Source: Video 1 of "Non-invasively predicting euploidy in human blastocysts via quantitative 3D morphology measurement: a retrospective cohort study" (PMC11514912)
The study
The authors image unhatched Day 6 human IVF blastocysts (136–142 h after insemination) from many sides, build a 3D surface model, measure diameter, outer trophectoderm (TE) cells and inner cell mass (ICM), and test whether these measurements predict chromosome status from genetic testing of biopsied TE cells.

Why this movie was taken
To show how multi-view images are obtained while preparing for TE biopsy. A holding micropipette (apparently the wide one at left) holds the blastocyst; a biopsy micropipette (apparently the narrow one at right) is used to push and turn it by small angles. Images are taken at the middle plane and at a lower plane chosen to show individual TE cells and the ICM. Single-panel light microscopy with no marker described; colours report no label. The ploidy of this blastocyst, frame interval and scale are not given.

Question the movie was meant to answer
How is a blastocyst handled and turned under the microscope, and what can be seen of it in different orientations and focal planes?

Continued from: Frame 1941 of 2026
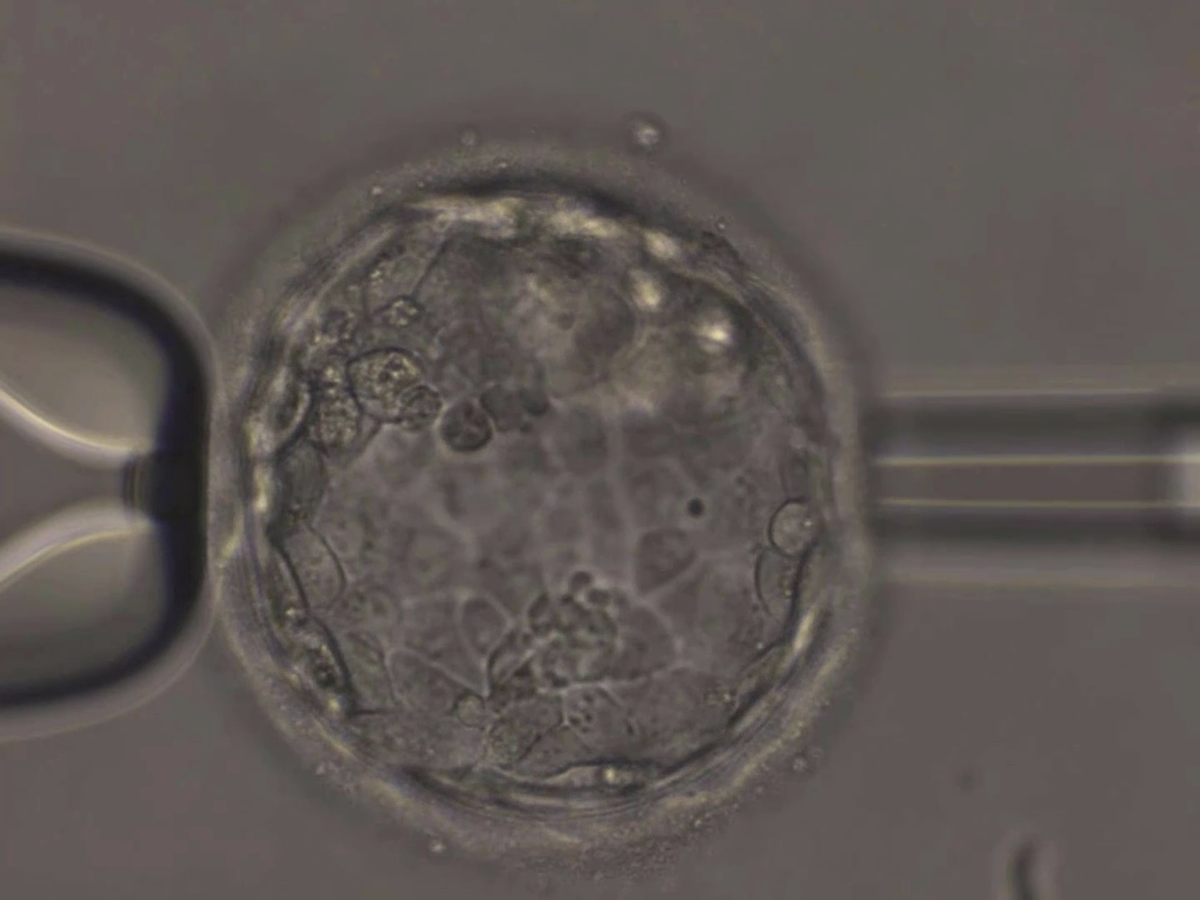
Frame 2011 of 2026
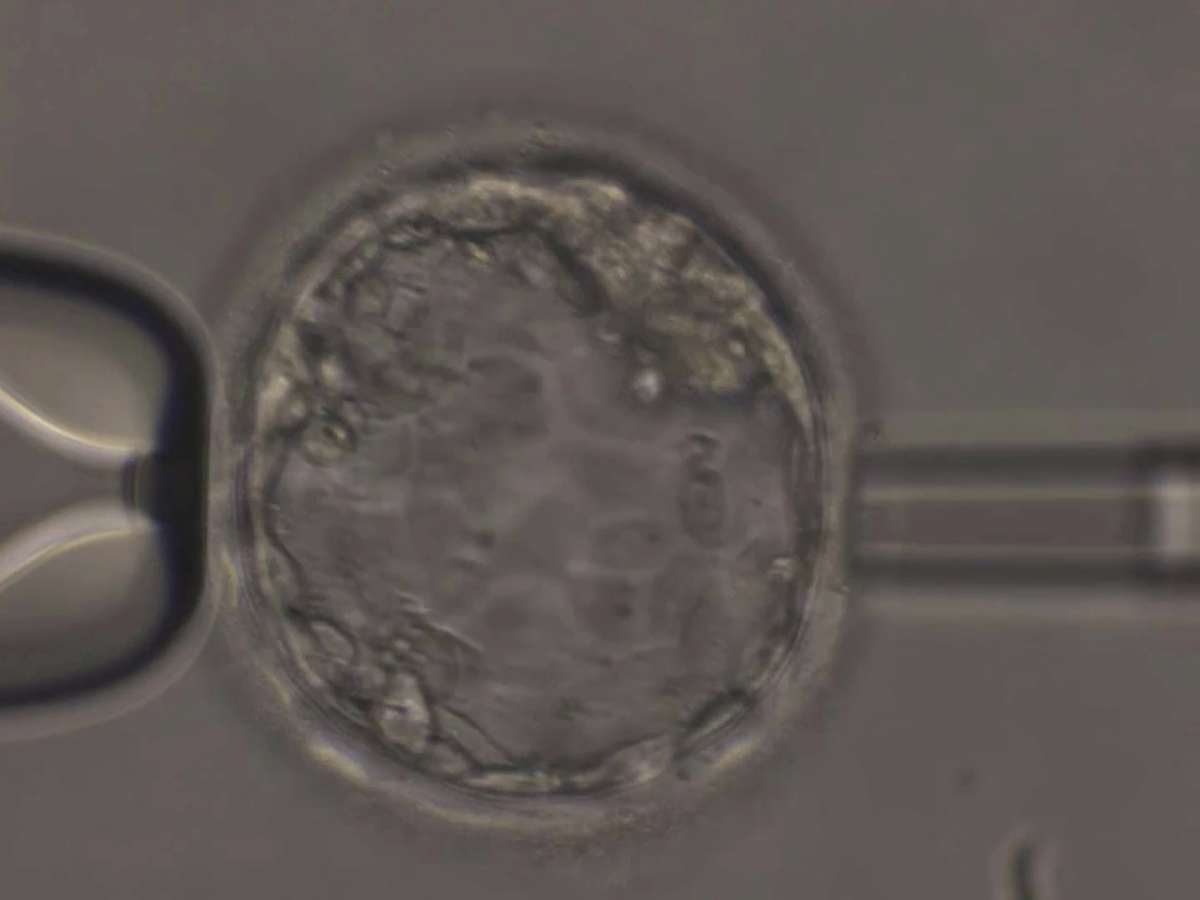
The blastocyst is rolled in two quick steps of about 20° with a still pause after each, and a third has begun, bringing its inner cell mass (ICM) from hazy, bright-spotted patches into a compact, granular mound in profile. This confirms that the earlier haze was ICM seen out of focus. The embryo has now turned through roughly 340° since its first profile view, so this is the same side coming round again. One small bright body sits at the ICM's cavity-facing margin, as it did in the first lower-plane view; a rounded cell and a fragment remain indistinguishable.

The chain and the lobed cluster move with the trophectoderm (TE) toward the holding-side rim. Most chain members merge into the thick rim view, leaving one vacuolated body distinct, while a stack of small bodies beside an oval TE outline turns face-on opposite. A zona particle shifts the same way, supporting joint rotation.

The biopsy pipette is now back, and the embryo narrows slightly; smeared TE borders reflect the motion. The cavity remains open, so even after repeated deformation the wall shows no sign of failure.

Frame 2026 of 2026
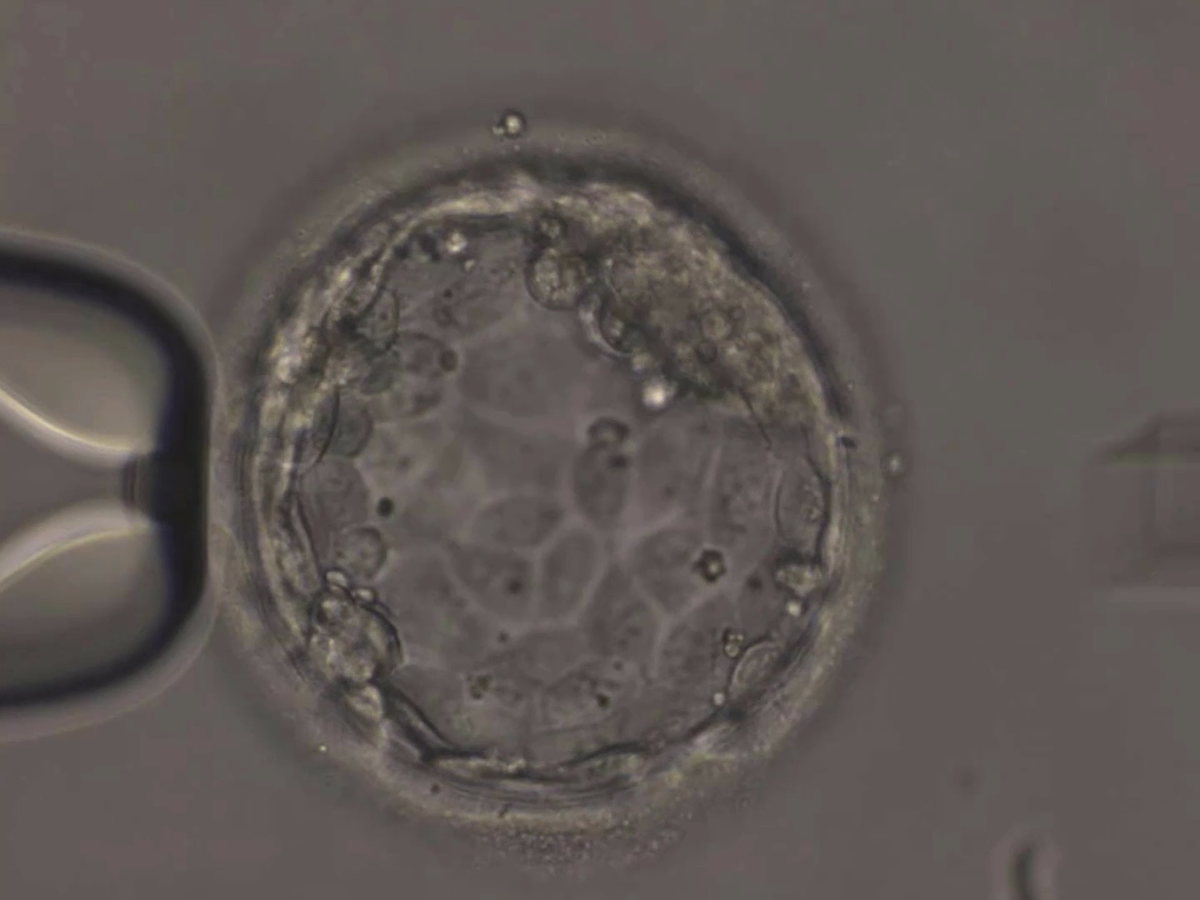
The blastocyst finishes its last roll, a turn of about 25° over the whole push, then regains its round outline as the biopsy pipette leaves. The cavity is still fully open, the embryo is no smaller than before it was first pushed, and the trophectoderm (TE) polygons join without a visible gap, so the repeated squeezing was apparently reversible and the seal probably held. This cannot exclude subtler damage.

The inner cell mass (ICM) stays in profile as a compact mound. A rounded, granular cell, a curved vesicle-like body and the small bright body stand out along its cavity-facing edge, in the same order as in the starting lower-plane view. The TE in focus is also the starting wall, after about two full turns and an in-plane swing: the oval cell with its stacked bodies and the surrounding borders match. These rounded cells are thus stable parts of the ICM margin, though hypoblast and poorly integrated or dying cells remain indistinguishable.

The oval TE cell and its stacked bodies travel together toward the holding pipette, again showing attachment. Near that rim, smooth domed cells line the wall beside flatter polygons, some with probable nuclei. These views show the embryo's organization, but not its ploidy.

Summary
This human blastocyst is a sealed, fluid-filled trophectoderm (TE) shell inside its zona, with the inner cell mass (ICM) attached to one wall. In mouse embryos, Na/K-ATPase draws water in and junctions retain it (PMC3617173); cavity pressure probably stretches this TE too. Frame interval is unknown, so times are frame numbers. Frames 1–401 and about 513–737 repeat still images and cannot show stability. Between them, refocusing (about 450–500) reveals the TE as a continuous polygonal sheet. From about 760, pushes of mostly 15–27° roll the embryo through about two full turns. TE, ICM, attached bodies and zona particles move together. The ICM appears as profile, far-wall haze, profile (1356), broad field (1461), dense band (1686), haze and profile again (2011–2026); these are changes of view, not growth or shrinkage. The starting TE wall returns at 1356 and 2026, and the chain region of 1201–1226 at 1861–1901, with the same cells, neighbours and attached bodies. Each squeeze narrows the embryo by several per cent and release restores it, which fits passive elastic recoil. The cavity stays open without shrinking or tearing, though subtle damage cannot be excluded. No division was seen.

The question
The movie answers this clearly for handling and visible anatomy. The holding pipette backs the zona while the biopsy pipette presses at one depth and apparently sweeps toward the focused wall, rolling the embryo by contact; pressing alone hardly turns it (about 1389). Stroking the lower flank instead swings it about 70° in the viewing plane (1565–1581). The middle plane shows the cavity, thin TE rim and ICM profile (frame 1); the other plane shows individual TE cells, some with probable nuclei (746, 881, 1701, 2026). Turning exposes the ICM in profile (1356, 2026) or broadly (1461), and brings otherwise hidden round bodies into view (1201, 1296). Coverage is good around the roll axis, but depth and the regions near the axis remain uncertain. The movie does not show biopsy or ploidy.

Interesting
1. *Vacuolated round bodies travel with the TE* (1201–1356) and return in the same order one turn later (1861–1941). They could be cells excluded from the epithelium, or dying cells and fragments. I am confident they are attached, but unsure of their identity or whether they lie in the cavity or under the zona, where excluded cells have been found in other human blastocysts (PMC5575028). Confocal imaging with membrane, DNA and cleaved-caspase labels would locate and classify them; sequencing them separately would test whether they differ in chromosomes.

2. *TE cells differ several-fold in apparent size within one patch* (1121, 1161), with small domed cells wedged among broad flat ones. Recent local division, or uneven stretch, could cause this. I am fairly confident of the mixture, but not that whole regions differ in crowding, because sizes overlap and viewing angle distorts area. 3D segmentation of labelled junctions and nuclei, plus time-lapse of divisions, would test it.

3. *The same rounded cells line the ICM edge* at 746, 1356 and 2026. They might be hypoblast, which in human embryos comes to line the cavity around late Day 6 to Day 7 (PMC10233721), or poorly integrated or dying cells. Their persistence is likely; their fate is unknown, and they lay on the rim side at 1581. GATA4/SOX17, NANOG and cell-death staining would separate these options.

